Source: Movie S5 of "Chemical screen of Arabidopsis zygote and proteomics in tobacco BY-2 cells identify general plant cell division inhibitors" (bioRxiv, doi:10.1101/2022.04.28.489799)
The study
The authors test compounds from chemical libraries on Arabidopsis zygotes, then use tobacco BY-2 suspension-cultured cells for live imaging and proteomics to study how selected compounds act on plant cell division.

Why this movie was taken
To compare a kinesin marker without and with PP2, a compound known as a Src kinase inhibitor in animals. The BY-2 cells express fluorescent markers for PAKRP1L (a class II Kinesin-12, a microtubule plus end-directed motor) and microtubules. Merged frames show magenta and green; the text supplied does not say which colour is which marker. The movie opens with a card reading "Control cell (no compound)"; a PP2-treated cell is expected later, probably after its own card, but this is inferred from the caption. Images were taken every 30 s. The printed clock counts from anaphase onset; the caption calls it h:min, but the 30 s interval and the matching Movie S4 suggest min:s. It may restart for the second cell. Scale bar 10 µm.

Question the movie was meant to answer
Where are PAKRP1L and microtubules during division, and does this differ between an untreated cell and a PP2-treated cell?

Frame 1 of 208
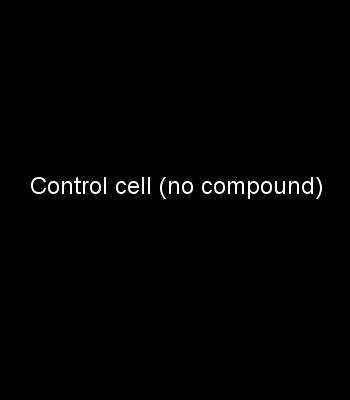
The system is a tobacco BY-2 cell, a walled cell that cannot pinch in two and must build a new wall from the inside out. In plant cells generally, the spindle separates the chromosomes at anaphase, and microtubules left or newly made between the two sets are organised into the phragmoplast, two opposed arrays with their plus ends toward the midplane. Golgi-derived vesicles travel along them and fuse there into a cell plate. The phragmoplast then widens as microtubules disassemble at its centre and form at its edge, until the plate meets the parental wall. In other work, class II Kinesin-12 motors such as PAKRP1L concentrate at the phragmoplast midzone, where they are thought to help keep the opposed plus ends organised and their overlap short.

Here PAKRP1L and microtubules are both labelled, so the movie can test whether the motor finds the midzone and stays there as the array expands, and whether PP2 changes this. PP2 inhibits Src kinases in animals, but plants lack clear Src counterparts, so its target here is probably something else.

No cell is visible yet: the opening card only identifies the first cell as the untreated control, so its mitotic stage is still unknown.

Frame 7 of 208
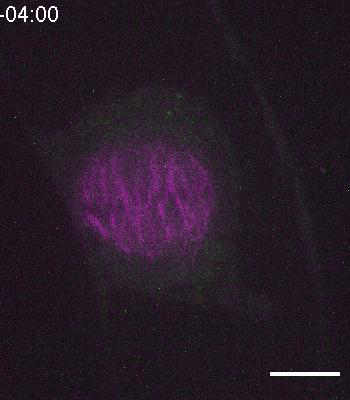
The control cell is in late prometaphase or metaphase, with a bipolar spindle already built and, if the clock is min:s, about four minutes left before anaphase. The stage comes from the clock and the spindle's shape, because chromosomes are unlabelled. The fibrous signal must be the microtubules: thick bundles, probably including kinetochore fibres, run roughly parallel along one axis in a barrel about 19 µm wide and 16 µm long. Its poles are broad, as expected in flowering plants, which lack centrosomes and gather minus ends through dispersed nucleation and motor activity.

By elimination, the other signal is PAKRP1L. It is only a faint haze in the surrounding cytoplasm, with no visible enrichment on the spindle or its equator. Antiparallel microtubules probably already overlap within the spindle, so overlap alone may not recruit this motor. Its binding may be held back until anaphase, perhaps by mitotic CDK phosphorylation, though this frame cannot test that.

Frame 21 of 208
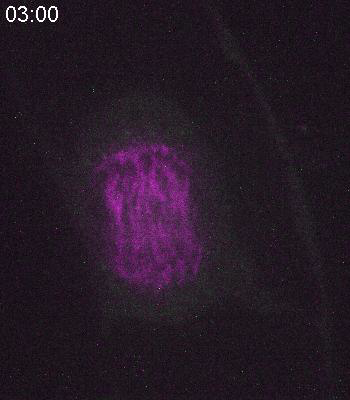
The control cell has gone through anaphase, elongating its spindle and gathering the microtubules between the poles into a narrower column. The spindle kept its broad barrel shape until anaphase onset. Over the next three minutes it lengthened from about 17-18 to 21 µm while its middle narrowed from about 19 to 12 µm. Elongation fits anaphase B, probably driven by sliding of antiparallel microtubules. Narrowing probably reflects loss of kinetochore fibres plus bundling of the remaining interzone microtubules. Dark gaps near the poles may be the unlabelled chromosomes, now separated. The dense interzone is likely the starting material for the phragmoplast.

PAKRP1L still shows no midzone line, only faint cytoplasmic haze. So anaphase onset, when CDK activity normally drops, does not bring visible recruitment within three minutes; the CDK idea survives only if binding is slow or also needs a compacted midzone. The 30 s step between frames confirms the clock reads min:s.

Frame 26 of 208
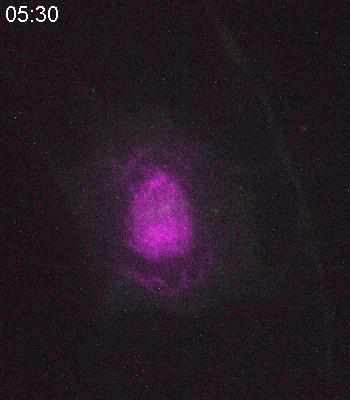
The control cell is turning its anaphase interzone into an early phragmoplast, and PAKRP1L binds its middle. Between 3:30 and 4:00 the central microtubules separate from the polar ones, leaving a dark gap, clearest at one pole, where the unlabelled chromosomes probably sit and nuclei will reform. The polar microtubules dwindle to faint arcs while the central array shortens to about 13 µm, narrows to about 9 µm and brightens steadily. Loss of minus-end portions near the chromosomes probably shortens it; the brightening suggests bundling plus new polymer, perhaps from γ-tubulin/augmin nucleation on existing microtubules, with tubulin freed at the poles.

PAKRP1L first gathers as a weak, broad band at 4:30 and by 5:00-5:30 forms a faint but continuous line across the array. Microtubules do not yet dip there, so the motor arrives before two separate halves can be seen. Its timing, during compaction rather than at anaphase onset, fits a motor that needs bundled antiparallel overlaps; in Arabidopsis the crosslinker MAP65-3 reaches these first and is needed to retain PAKRP1 [PMC6747500]. Slow dephosphorylation remains possible.

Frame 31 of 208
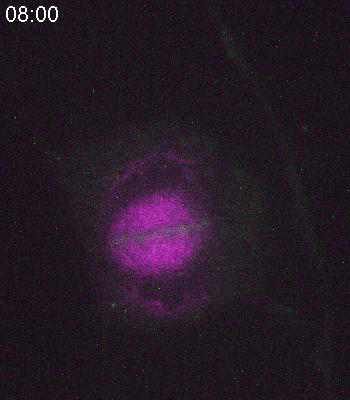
The control cell now has a recognisable phragmoplast, with PAKRP1L concentrated along its midzone. The motor's line strengthens until about 7:00-8:00 and lengthens to span nearly the full width of the array. Microtubule signal begins to dip along it at 6:00 and by 6:30-8:00 is about a fifth weaker there than in the flanking halves, so the array now looks like opposed sets with little overlap. The dip follows the motor's arrival, so separated halves are not needed to recruit it. PAKRP1L may instead help keep the opposed plus ends in order: Arabidopsis microspores lacking it and PAKRP1 fail to build a bipolar array [PMC6747500]. The order seen here does not prove that.

The array widens from about 9 to 14 µm but stays about 12-13 µm long, and PAKRP1L extends with it. New microtubules probably form at the flanks, though outward spreading could contribute, since the array dims slightly. Its centre remains filled, so the hollow, ring-like stage has not begun.

Polar microtubules have not kept dwindling: arcs persist, probably around the reforming nuclei, outlining dark pockets at both poles.

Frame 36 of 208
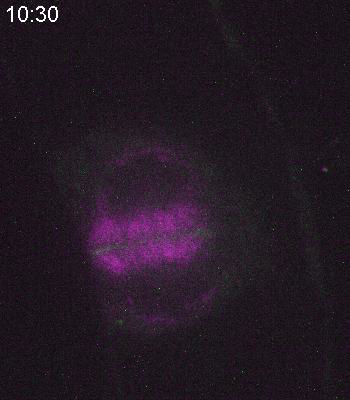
The control cell's phragmoplast is changing from a compact, filled barrel into a shorter, wider array that builds outward. From 8:00 to 10:30 it widens from about 14 to 17 µm, mostly toward one side, while shortening from about 12 to 8 µm. Its distal faces retreat toward a midzone that stays in place, so microtubules are losing their minus-end portions or being replaced by shorter ones.

PAKRP1L extends with the midzone to both edges. By 10:00-10:30 its line has faded through the middle but remains clear at the edges, especially the advancing one, where microtubules are also densest. This suggests the motor leaves as central microtubules begin to turn over and joins plus ends formed at the rim. Bleaching could dim both markers, but not in this uneven pattern. The centre still holds many microtubules, so a hollow ring has not formed.

The dark pockets expand mainly into the space the array vacates, probably as daughter nuclei decondense and swell.

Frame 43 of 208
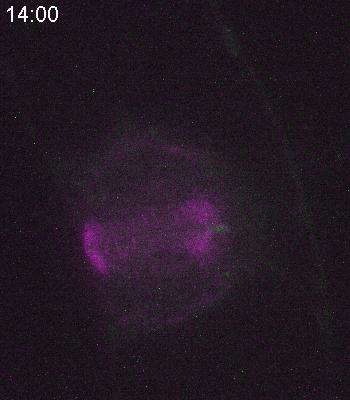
The control cell's phragmoplast has become hollow, with microtubules lost from the older centre and kept at the expanding rim. The centre thins gradually until 12:00, then clears quickly; by 14:00 only haze joins two bright flanks, probably a ring cut in cross-section. Neighbouring flanks stay bright, so bleaching cannot explain this. Central microtubules probably depolymerise as the plate matures there, freeing tubulin for the rim, but the plate is unlabelled.

The flanks have swapped roles. The one that led until 10:30 slows almost to a stop by 12:30, loses its PAKRP1L line by about 12:00, and from 13:00 is a thin crescent without a midzone gap. It has probably reached the parental cortex and begun to dismantle, though tilt could also hide the midzone. The opposite flank, nearly still before, now advances about 3 µm and keeps two halves with PAKRP1L between them, so the array spans about 20 µm.

PAKRP1L is lost from the middle and from the stalled, now trailing flank, and concentrates at this new leading edge, projecting slightly beyond the dense microtubules, perhaps on sparse new plus ends. This supports its following newly built midzone.

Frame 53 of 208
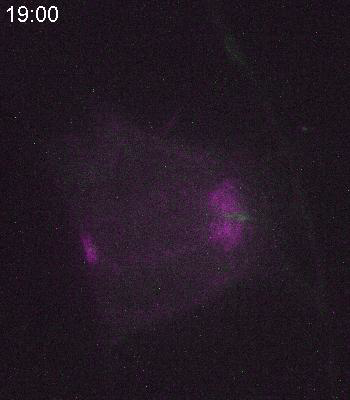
The control cell is now expanding its phragmoplast almost entirely from one side, a polarised mode known from other vacuolated plant cells whose division starts near one wall. The advancing flank moves outward steadily, about 3 µm in five minutes, stretching the structure to roughly 22 µm. It keeps two dense microtubule halves, while the haze behind it nearly disappears. This fits a treadmill-like cycle, with microtubules lost on the inner side and new ones nucleated on the outer side, rather than a fixed bundle being pushed along.

PAKRP1L stays at the midzone throughout, as a short line between the halves that still projects ahead of them. The motor therefore keeps joining newly formed plus ends, or it is carried forward with the edge.

The trailing crescent stays put and shrinks from about 7 to 4 µm, without visible PAKRP1L. This strengthens the view that it has reached the parental cortex and is dismantling, probably because the plate is attaching there, although the plate is unlabelled.

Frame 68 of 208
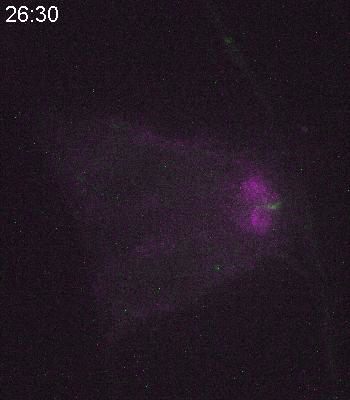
The control cell has finished dismantling the phragmoplast on its trailing side and now expands on one front only. The trailing crescent fades through 23:00 and is gone by 24:00, while the advancing flank stays bright. This local loss fits a plate edge that has reached the parental cortex and no longer needs microtubules, although attachment itself is not visible.

The advancing flank moves another 4-5 µm at about 0.6 µm/min, as before, and keeps its width of about 5 µm. Assembly ahead and loss behind are therefore probably balanced. Its midzone also shifts about 1.5 µm toward one daughter, perhaps as the edge is guided to the cortical division site, though cell movement could contribute.

PAKRP1L remains between the two halves and 1-2 µm ahead of them. Its line is most distinct around 23:00-25:00, then weaker at 26:30; focus may explain this. A faint line ahead, probably the parental wall, suggests a few micrometres remain, so expansion is not complete.

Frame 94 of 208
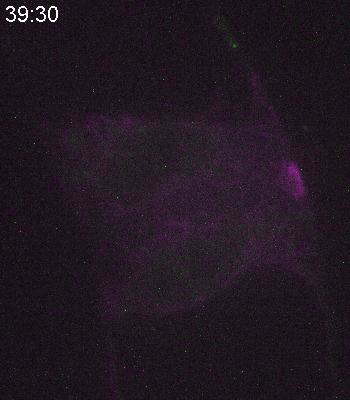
The control cell's phragmoplast has reached the parental wall on its last side and is being dismantled, so cytokinesis is nearly finished in this plane. The flank advances at about 0.5 µm/min, its midzone still drifting toward the same daughter, and touches the cell edge around 33:00. Guidance to the cortical division site could explain the drift, though cell movement may add to it.

PAKRP1L leads the flank until contact, then almost disappears by 35:00 while the microtubules are still bright. The two halves next flatten into a thin crescent against the wall, without a visible midzone gap by 37:30, and dim by 39:30. Assembly has probably run out of room while loss continues behind. The motor may lose its binding site as the opposed plus ends disperse. The trailing flank's similar crescent now more strongly suggests cortical arrival.

Other arrays begin to return before this one is gone. Microtubule signal between the daughter nuclei, at its lowest around 30:00-33:30, rises slowly from about 35:00, and faint signal appears along the cell periphery from about 37:30, perhaps the start of the interphase cortical array.

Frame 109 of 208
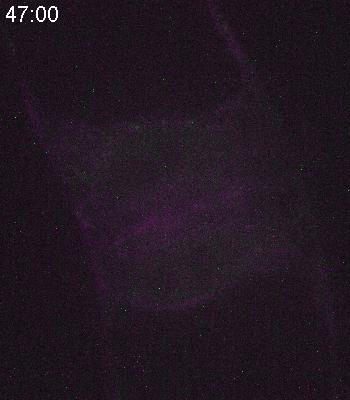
The control cell has cleared its last phragmoplast microtubules, ending cytokinesis in this plane, and is building an interphase-like array in the two daughters. The crescent at the parental wall dims and shrinks from 39:30, leaves only a trace at 44:30 and is gone by 45:30-46:00. Its loss while other microtubules become clearer argues against bleaching or focus drift as the only cause.

Between the daughter nuclei, the diffuse microtubule haze keeps strengthening until about 44:00, then holds its level while it resolves into streaks roughly parallel to the division plane. These are probably microtubules along the young cross wall, perhaps seeded from the facing nuclear surfaces and supplied partly by tubulin freed from the phragmoplast. They lack two opposed halves, so a renewed phragmoplast is unlikely. Signal also sharpens along the side walls, supporting a returning cortical array.

PAKRP1L marks none of these microtubules and remains only a faint haze, including over the nuclei. Its concentration therefore seems to require the phragmoplast midzone, not just microtubules.

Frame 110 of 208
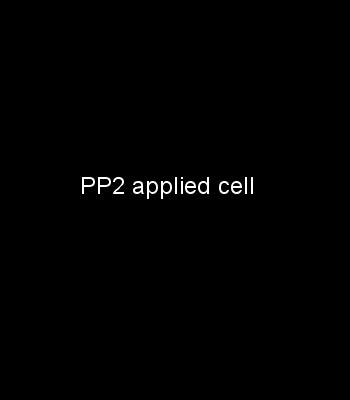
The movie now leaves the control cell and turns to a different BY-2 cell treated with PP2; only its title card is visible, so nothing can yet be said about the drug's effect, and the control's last daughters were not followed beyond 47:00.

The control sets the benchmarks. PAKRP1L formed a midzone line by about 5 minutes after anaphase onset, the phragmoplast centre emptied by about 14 minutes, the motor led the advancing edge at roughly 0.5-0.6 µm/min to the wall near 33 minutes, and the last phragmoplast microtubules vanished by about 46 minutes.

If PP2 blocks motor recruitment, the midzone line should be missing or late. If it disturbs microtubule turnover instead, PAKRP1L could arrive normally while the array fails to hollow out or expands slowly. With one cell per condition, small timing differences could simply reflect cell size or phragmoplast position.

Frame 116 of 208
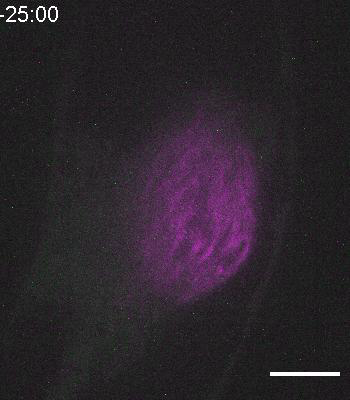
The PP2-treated cell is already in mitosis, probably prometaphase, with microtubules filling a loose oval mass about 25 µm long and 17 µm wide, 25 minutes before anaphase on its restarted clock. Wavy bundles run roughly along the long axis and bend around dark gaps, probably unlabelled chromosomes not yet aligned. Microtubules inside the mass suggest that the nuclear envelope has broken down, although a section grazing a prophase nucleus could look similar. The poles and equator are unclear, so spindle organisation is still in progress or the spindle is tilted.

PAKRP1L is only a faint cytoplasmic haze, with no enrichment on these microtubules, as in the control before anaphase.

PP2 has therefore not prevented microtubule assembly here. The looser array cannot yet be called a drug effect, because the control was first seen only about four minutes before anaphase, and the time from drug addition is unknown.

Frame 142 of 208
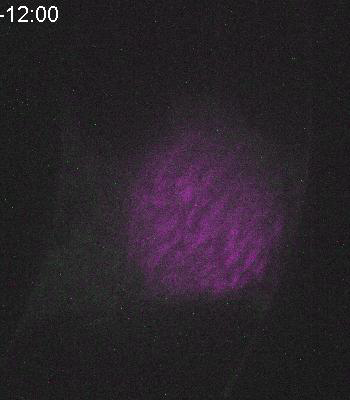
The PP2-treated cell is slowly reorganising its mitotic microtubules from an elongated, tangled mass into a rounder spindle with a more common bundle direction. Most rounding occurs by about -20:30; by -12:00 the mass is about 22 by 24 µm. Bundles that curved around dark gaps at one edge give way by -14:00 to short, roughly parallel streaks running obliquely to the original long axis. This supports prometaphase over a grazed prophase nucleus: motors and crosslinkers are probably aligning microtubules as kinetochore fibres form and chromosomes move toward alignment, although chromosomes are unlabelled.

Clear poles and an equator are still missing, and the array is larger and less ordered than the control's shortly before anaphase. PP2 could be slowing spindle assembly, but a tilted spindle or the earlier stage could explain this too.

PAKRP1L remains a faint cytoplasmic haze, so PP2 does not cause visible premature binding to the spindle.

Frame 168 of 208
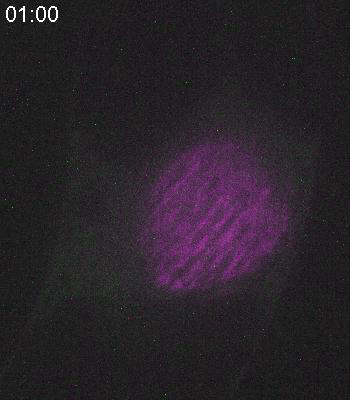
The PP2-treated cell finishes aligning its spindle and, by the clock, has just entered anaphase. Until about -3:30 the microtubules remain short, somewhat irregular streaks. They then join into longer, straighter bundles, most clearly between -1:00 and 1:00, running obliquely across the cell in an array that tightens slightly to about 20 by 23 µm. Crosslinking and sliding by motors probably produce the order. Loss of kinetochore fibres at anaphase may also reveal longer interzone microtubules, although a small change in tilt or focus could do the same.

Chromosome separation and an equatorial gap are not visible, so anaphase rests on the clock. If that is right, PP2 has not blocked bipolar alignment or, probably, satisfaction of the spindle checkpoint. The spindle is larger and its poles less distinct than the control's. The 25 minutes watched before anaphase are not clearly slow: an untreated cell in the study's companion PAKRP1 movie (Movie S4) also held a spindle for at least 35 minutes.

PAKRP1L remains cytoplasmic haze, as expected: the control took about 5 minutes after anaphase onset to recruit it.

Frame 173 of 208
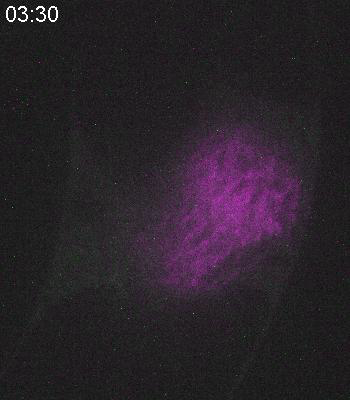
The PP2-treated cell now behaves as its clock predicts, remodelling the spindle into an anaphase interzone. The long, separate bundles of 1:00 lose their sharpness by 2:30, while the array draws in from its flanks and its middle brightens into a dense, finer mesh by 3:00-3:30. Shortening kinetochore fibres, together with bundling or new growth of interzone microtubules, probably explain this. The spindle also stretches slightly along its oblique axis, consistent with anaphase B. Small dark gaps near one pole at 2:00-2:30 may be arriving chromosomes, but these are unlabelled and no clean separation is visible.

PP2 therefore has not blocked this early reorganisation. The result is broader and less symmetrical than the control's narrow column at three minutes, with the dense region closer to one pole; spindle size, tilt or a drug effect on bundling could explain that.

PAKRP1L remains faint cytoplasmic haze, but the control had not recruited it by this time either, so recruitment is not yet late.

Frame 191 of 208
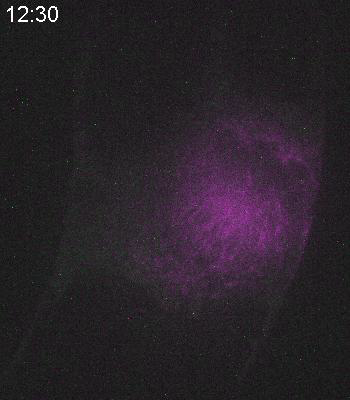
The PP2-treated cell exits anaphase and gathers interzone microtubules, but they do not become a recognisable two-sided phragmoplast. From 5:00 to 6:30 the interzone condenses into a bright, compact mass. Dark pockets separate it from microtubule arcs at the nearer pole and probably hold unlabelled chromosomes, which supports the anaphase timing. Bundles toward the other pole fade. After 8:00 the mass loses its edge and by 12:30 is a dimmer, broader mesh of fine streaks. Bleaching may add to the dimming, but the spreading suggests that bundling or plus-end alignment is not maintained.

PAKRP1L forms no visible midzone line, whereas the control's was continuous by 5:00-5:30 and strongest by 7:00-8:00. Its haze persists, so the motor is probably present but unrecruited. Missing motor could leave plus ends disordered, or disorder could remove its binding site. A tilted phragmoplast could hide both the line and the halves in this cell. But another PP2 cell in the study (Movie S4), lying side-on and carrying the related PAKRP1, shows a sparse gap between two dense microtubule halves at 4:00-7:30 and still no motor line, so tilt alone is an unlikely explanation. The centre here has not cleared either, although the control's was rapidly emptying by now.

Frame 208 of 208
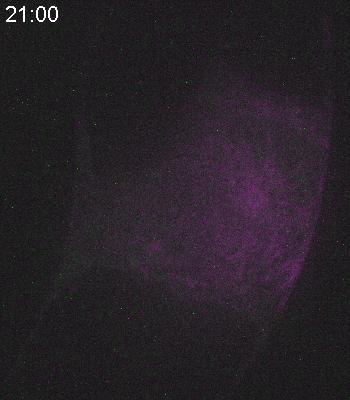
The PP2-treated cell loses its interzone microtubules without making a recognisable phragmoplast. The fine mesh fades and spreads from 14:00, leaving by 18:00-21:00 a diffuse network and a small bright patch beside the dark pocket, perhaps a bundling remnant or microtubules seeded from a reforming nucleus. The centre does not clear between bright flanks, so this is dispersal rather than the control's hollowing and outward growth. Bleaching may add to the dimming, but signal builds along the nearby side wall from about 14:00, roughly doubling by 20:00, and forms streaks there by 19:30-21:00. Probably the freed tubulin is re-entering a cortical array, a step seen only around 37:30 in the control; mitotic exit may therefore continue although cytokinesis fails.

PAKRP1L never forms a midzone line, far beyond the control's 5:00, so simple delay is now less likely. PP2 probably disrupts phragmoplast organisation, but whether motor loss is cause or consequence is unresolved. In Arabidopsis, microspores lacking both PAKRP1 and PAKRP1L fail to make a bipolar array, whereas somatic cells divide normally [PMC6747500], so loss of these motors alone may not explain the failure here. The plate is unlabelled, and this is one cell in one plane.

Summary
A walled BY-2 cell divides by converting its anaphase spindle into a phragmoplast, which in plants guides vesicles that build the cell plate. In the control, interzone microtubules narrowed by 3:00 after anaphase onset and compacted. PAKRP1L formed a faint line across them by 5:00 and strengthened until 7:00-8:00; the microtubules separated into two visible halves only from 6:00-6:30. The centre emptied by 14:00, while PAKRP1L stayed at the advancing edge. The side that led at first stalled by about 12:30 and was dismantled by 24:00. The other side then advanced at about 0.5-0.6 µm/min, reached the wall near 33:00, lost most PAKRP1L by 35:00 and its last microtubules by about 46:00. Interphase-like microtubules built up from about 35:00.

The PP2-treated cell aligned a broad spindle between -25:00 and 1:00, then condensed interzone microtubules by 6:30. These spread into a mesh by 12:30 and mostly faded by 21:00, without recognisable halves, hollowing or outward expansion. PAKRP1L remained haze. Probably PP2 disrupted phragmoplast organisation rather than microtubule assembly itself.

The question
The movie answers partly: localisation is clear in the control, but the PP2 difference rests on one cell. In the control, PAKRP1L is absent from the spindle (frames 7-21), joins the midzone (26-31), follows the expanding edge (43-68) and leaves after wall contact (94). Microtubules form the spindle, then the two-sided, hollowing phragmoplast, then peripheral arrays. With PP2, microtubules form a spindle and dense interzone (142-173) but disperse (191-208), and no PAKRP1L line appears by 21:00. The companion PAKRP1 movie (Movie S4) agrees: its untreated cell has a motor line at 5:30, its PP2 cell none, although a gap between microtubule halves is visible there. Marker identity is inferred from structure. Tilt, low expression, bleaching and the shorter recording limit certainty, and the movie cannot show whether motor loss causes the disorder.

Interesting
PAKRP1L projects about 1-2 µm ahead of the dense microtubules at the control's advancing edge (frames 43-68). It may bind sparse new plus ends or cell-plate material and help organise incoming microtubules. I am moderately sure of the offset, but not of its cause. Faster, higher-resolution imaging with EB1 and a membrane dye could test this.

PAKRP1L arrives about five minutes after anaphase onset, as the interzone compacts and about a minute before a microtubule-poor midzone is visible. Dephosphorylation, or overlaps first crosslinked by MAP65-3, which precedes these motors in Arabidopsis [PMC6747500], could set this delay. The timing is clear in this cell; the mechanism is a guess. Phosphosite mutants, and MAP65-3 imaged with PP2, could separate these possibilities.

Peripheral microtubules strengthen in the PP2 cell from about 14:00, compared with about 37:30 in the control. Mitotic exit may continue when the phragmoplast fails, with freed tubulin feeding the cortex. Confidence is low to moderate, because focus and cell geometry differ. Imaging nuclear, cell-plate and microtubule markers in many cells, with PP2 washout, would test this.

